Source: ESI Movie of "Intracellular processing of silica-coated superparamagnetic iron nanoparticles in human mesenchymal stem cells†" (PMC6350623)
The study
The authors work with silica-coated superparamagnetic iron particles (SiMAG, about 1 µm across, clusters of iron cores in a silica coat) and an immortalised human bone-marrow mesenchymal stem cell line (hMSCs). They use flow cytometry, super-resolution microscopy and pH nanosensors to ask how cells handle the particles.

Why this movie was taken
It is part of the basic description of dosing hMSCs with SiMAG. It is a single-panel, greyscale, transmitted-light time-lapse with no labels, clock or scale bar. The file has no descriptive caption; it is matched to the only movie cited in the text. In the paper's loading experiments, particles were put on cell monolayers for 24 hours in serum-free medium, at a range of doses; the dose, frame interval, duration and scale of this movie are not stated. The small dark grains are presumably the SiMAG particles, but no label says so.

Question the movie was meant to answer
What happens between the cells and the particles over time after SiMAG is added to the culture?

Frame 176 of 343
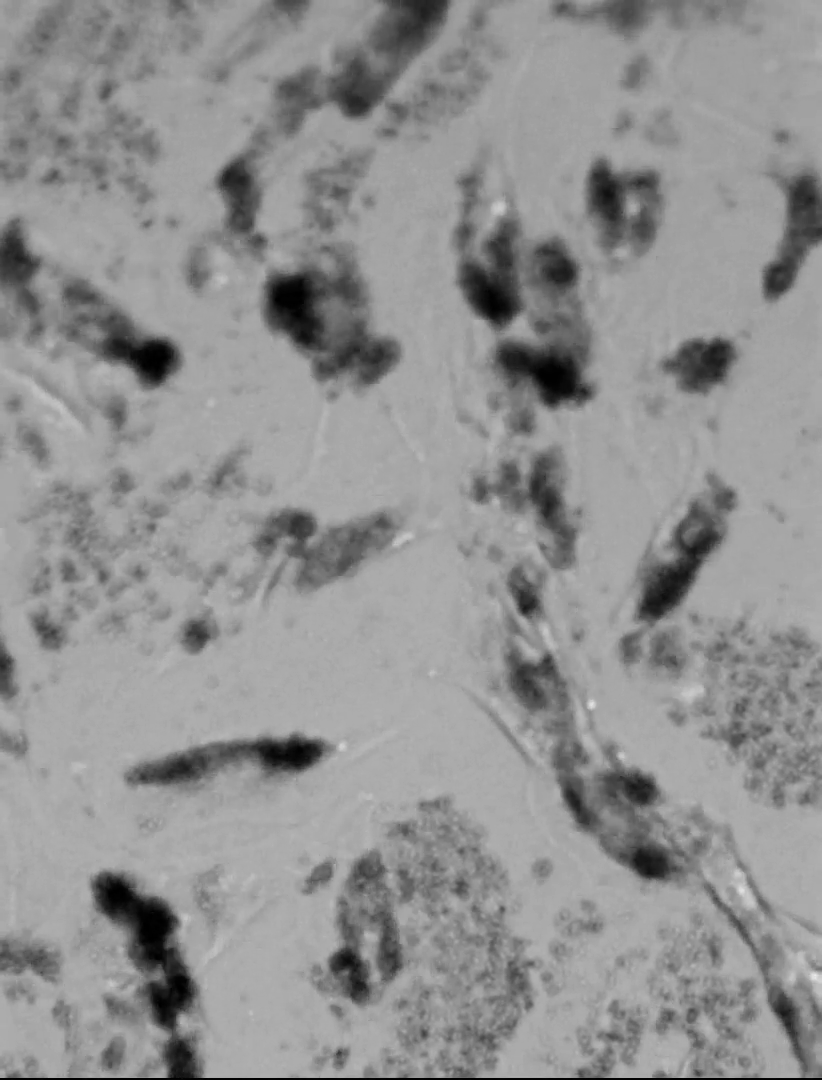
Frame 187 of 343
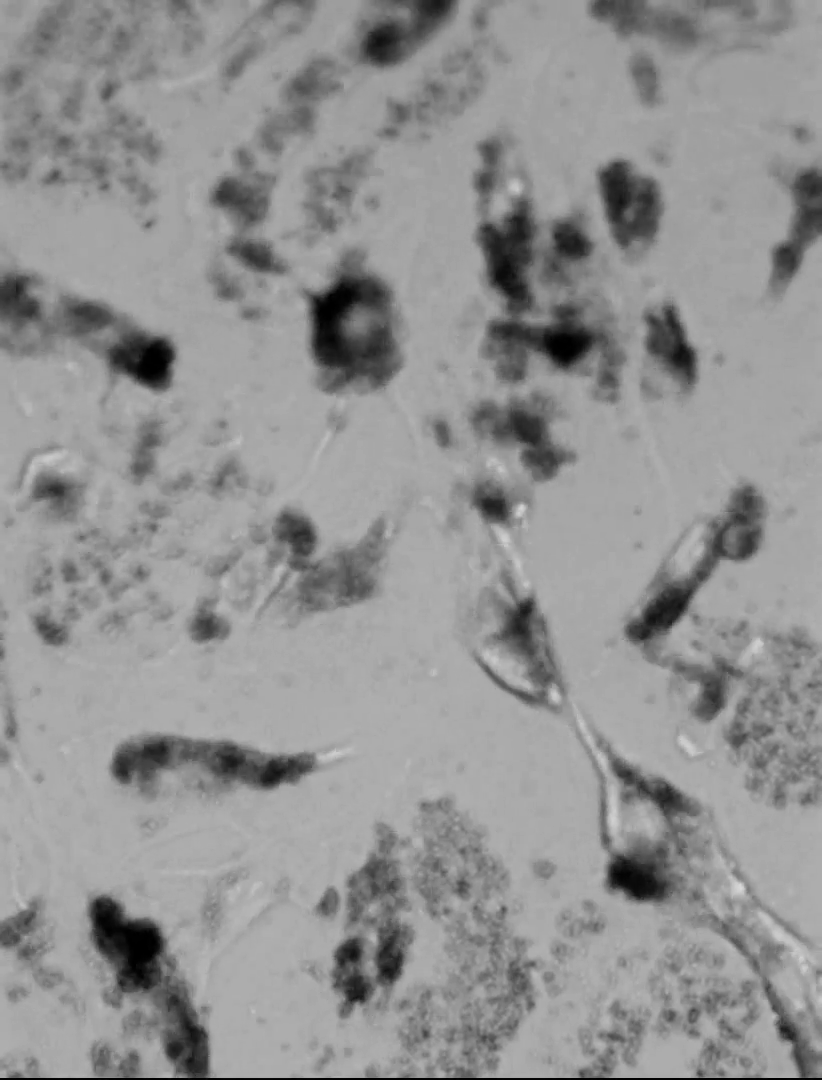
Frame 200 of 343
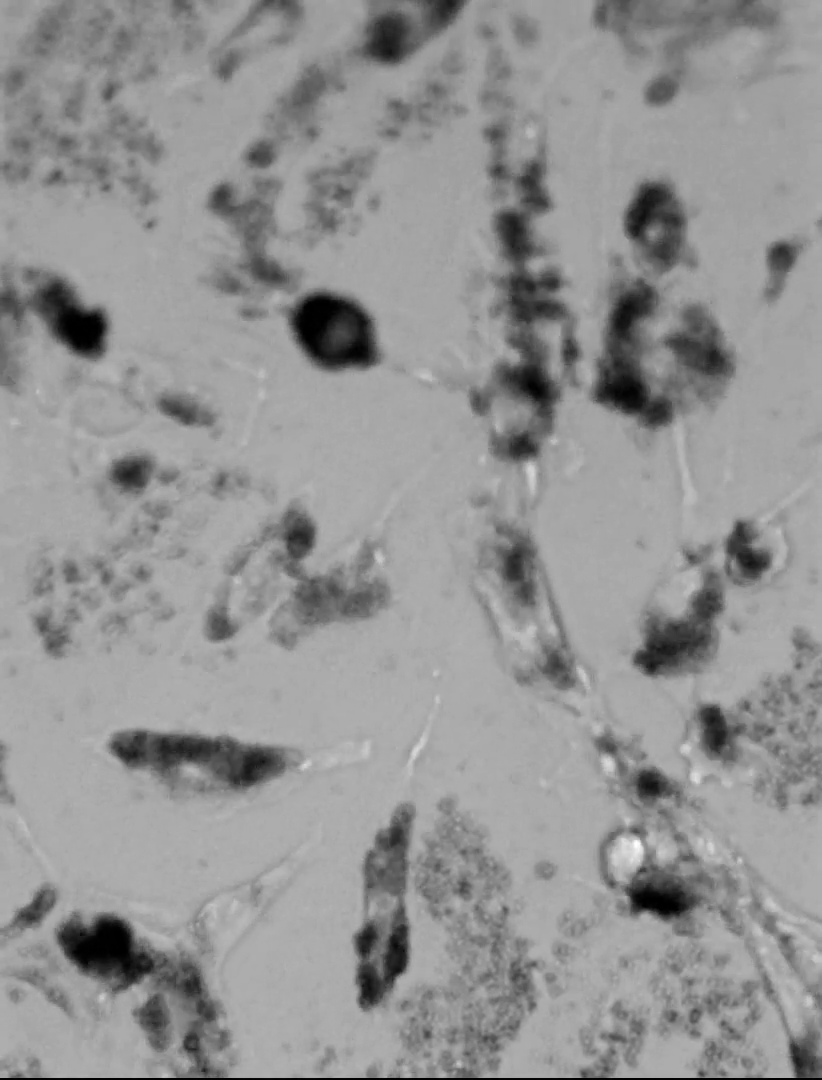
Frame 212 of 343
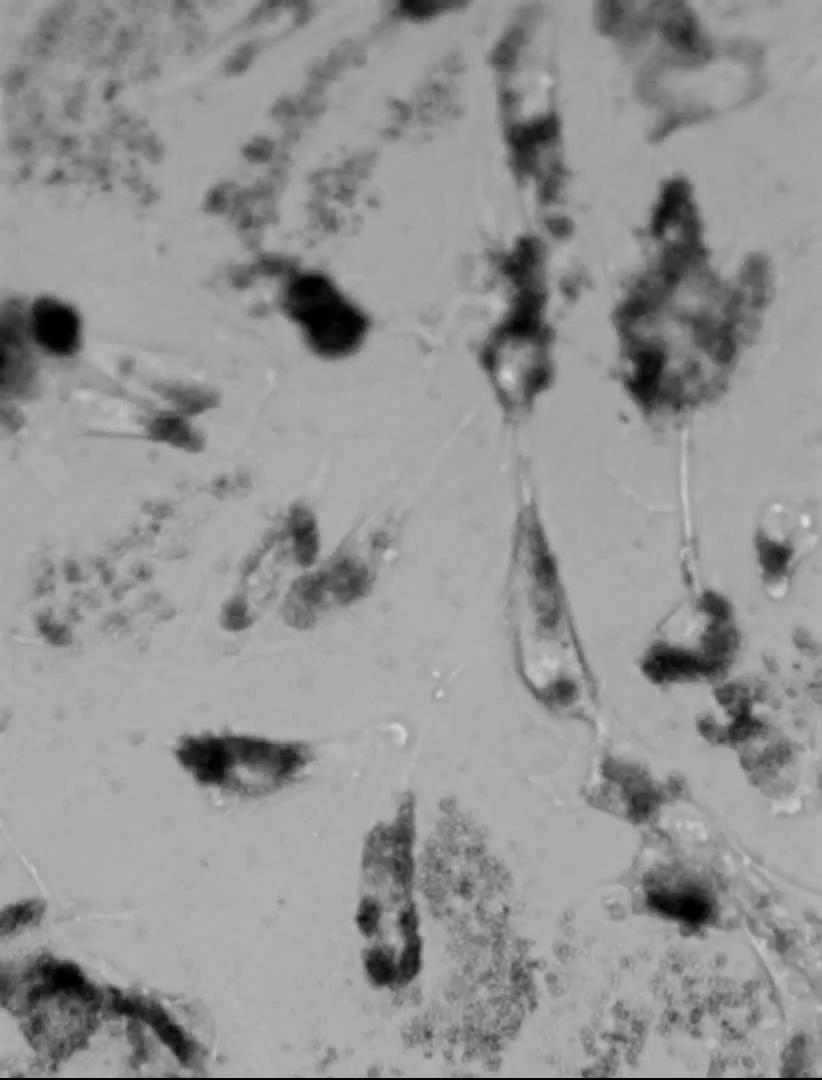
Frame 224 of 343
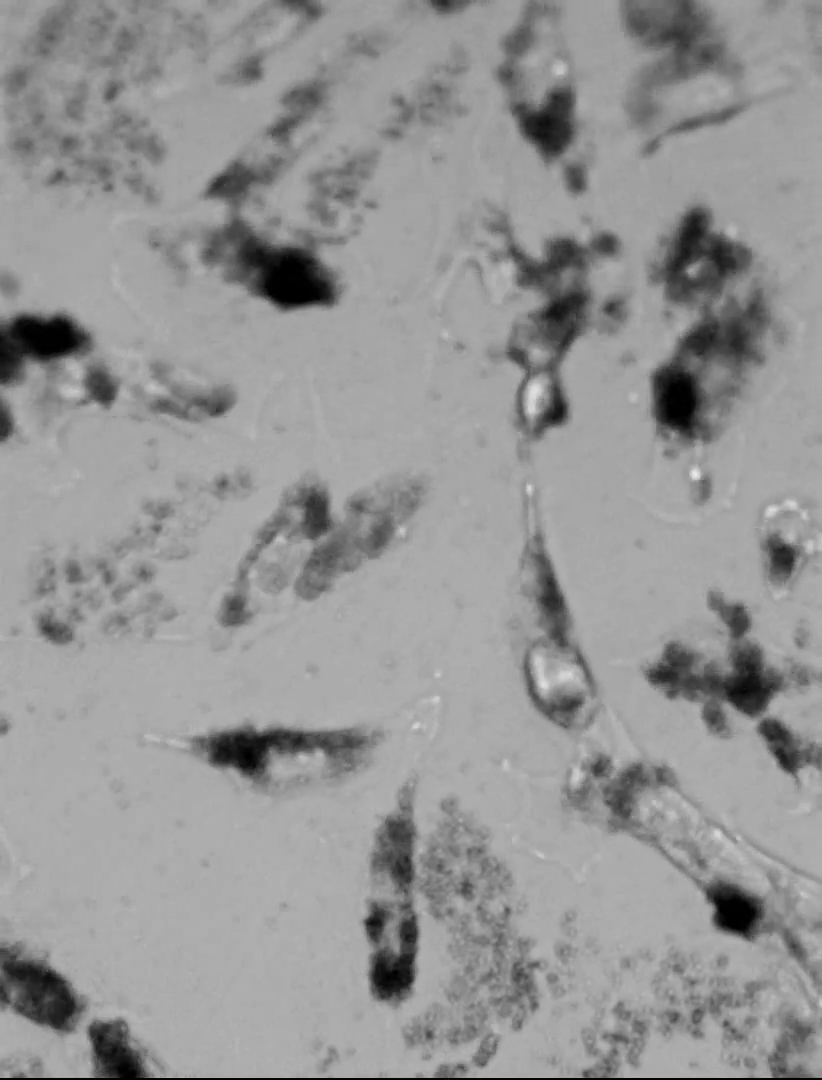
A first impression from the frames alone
A small body pinches off with its own grains, bubbles for about 100 frames, then rejoins the load. A crisp clear ring forms at one end of the spindle-shaped load (167-187), separates carrying a grain knot (200-212), keeps a frothy margin to about 316, and joins the main load by a dark stalk (323-333). Its small size and single knot suggest a cell fragment or cytoplast that stays active and returns cargo, although a small whole cell is possible. Anucleate fragments can remain motile in other systems. This would be an unusual reversible way to package a particle load.

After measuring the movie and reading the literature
Small ruffling body leaves a particle-laden stem cell
One small active body carrying its own clump of particles separates from a particle-filled stem cell, ruffles on its own for about 70 frames, then touches loaded material twice; it may be a small whole cell or a fragment without a nucleus, and no return of its particles is shown.

The decisive tests cannot be run: this movie has no nuclear or membrane label and no control. The test of cargo return that I could run came out against it. The body touched loaded material twice; it lost no grains in the first contact (summed darkness 109,806 before, 117,765 after), and after the second its knot is still a distinct lobe. Full return: 0 of 2 contacts.

What is seen, in one body: human mesenchymal stem cells gather dark grains, presumably SiMAG. A loaded cell carries a clear round body at one end. The body opens into a lamella, thins to a waist and comes free at about frame 206-208, as a bright tether disappears; the darkness joining it to the load falls from 60-86 grey levels to 4. It carries a knot that stays near 1,311 px2 over 33 frames, and its margin is active (4.68 against 1.07 grey levels in background).

The first reading needs correction. The body probably existed before 167: by eye, a pale-centred round feature is visible in the load in most frames from about 124, though my tracker failed there. It is linked to loaded material at about 278-298, parts at 300-316 and links again from 318; the second link starts as a prong from the load. Contact is shown, fusion is not.

Fragment or cell? Rounded, it is 39 px across, against 50-58 px for rounded whole cells and 30-37 px for new daughters. The spread body shows no pale nucleus, but about 5 of 12 other loaded cells or masses at frame 316 do not either. From 163-166 the load has two pale areas, and a division happened beside it earlier. I put a small whole cell at about 50% and a fragment at about 40%. Why it separates is untested.

The source paper cites the movie only for uptake; all six figures and most supplementary figures were opened and none shows this. Motile nucleus-free fragments released by retraction are already published as blebbisomes (PMC11906356), and the same group found no detectable particle transfer between MSCs (PMC5573958). If this is a fragment, only its particle load and MSC origin would be new; if a cell, the event is ordinary. A second small frothy body was noticed nearby, without a systematic count. Interest is low to modest.

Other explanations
1) A nucleus-free motile fragment (blebbisome or cytoplast type): about 40%. For: small; thin last waist and tether at release; blebbing, active margin; no pale nucleus in the spread body; published blebbisomes are released when a thin tube is severed after retraction. Against: the missing pale nucleus is weak evidence, because by eye only about 7 of 12 separate loaded cells or dark masses at frame 316 show a pale oval and about 5 of 12 do not; the knot (about 41 px across) could hide a nucleus; signs of a pre-existing body.
2) A cell held inside another that escapes: about 5%. For: ring surrounded by dark material before release. Against: one focal plane cannot tell inside from overlap; entosis papers were read as abstracts only.
3) Dying or apoptotic body: about 5%. For: frothy margin, heavy load. Against: it spreads, makes a lamella and keeps ruffling.
4) Imaging artefact: under 1%. No repeated frames or focus jump.
For the ending, contact or overlap is better supported than fusion: the first contact reversed and a waist remains after the second.

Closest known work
Nearest, opened: PMC11906356, blebbisomes. Same: large (to 20 um), actively blebbing, motile, released by retraction and severing of a thin tube, from fibroblasts as well as cancer cells, able to take up smaller vesicles. Differs: labels prove no nucleus there; in the passages read, no MSC line in culture, no micron-particle cargo and no return to a cell. Left as new, only if this is a fragment: a particle load inside such a body from MSCs.
Opened: PMC5573958, same group's SiMAG work with a time-lapse (Video S1): dilution by division and no detectable transfer to unlabelled cells in co-culture. A population assay; rare events not excluded.
Not opened, abstracts only: PMC12540046 and PMC12905855 (blebbisome reviews); PMC4552846 (cut anucleate fragments bleb); PMC13419584 (motile neutrophil cytoplasts); PMC10907354 and PMC7563411 (entosis).

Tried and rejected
My first draft favoured a fragment; the count of pale nuclei at frame 316 (about 7 of 12) and the two pale areas in the load from 163-166 weakened it. Automatic ring tracking locked onto bright background before about 166 and its scores overlapped those in other loads; not used. Footprints by threshold (body about 3,600-4,600 px2 at 212-242) leak near other material and overestimate spindle cells; the comparison rests on dark area. Whole-field footprints joined neighbours; dropped. Following the frame 48 daughters through the dark mass was not possible.

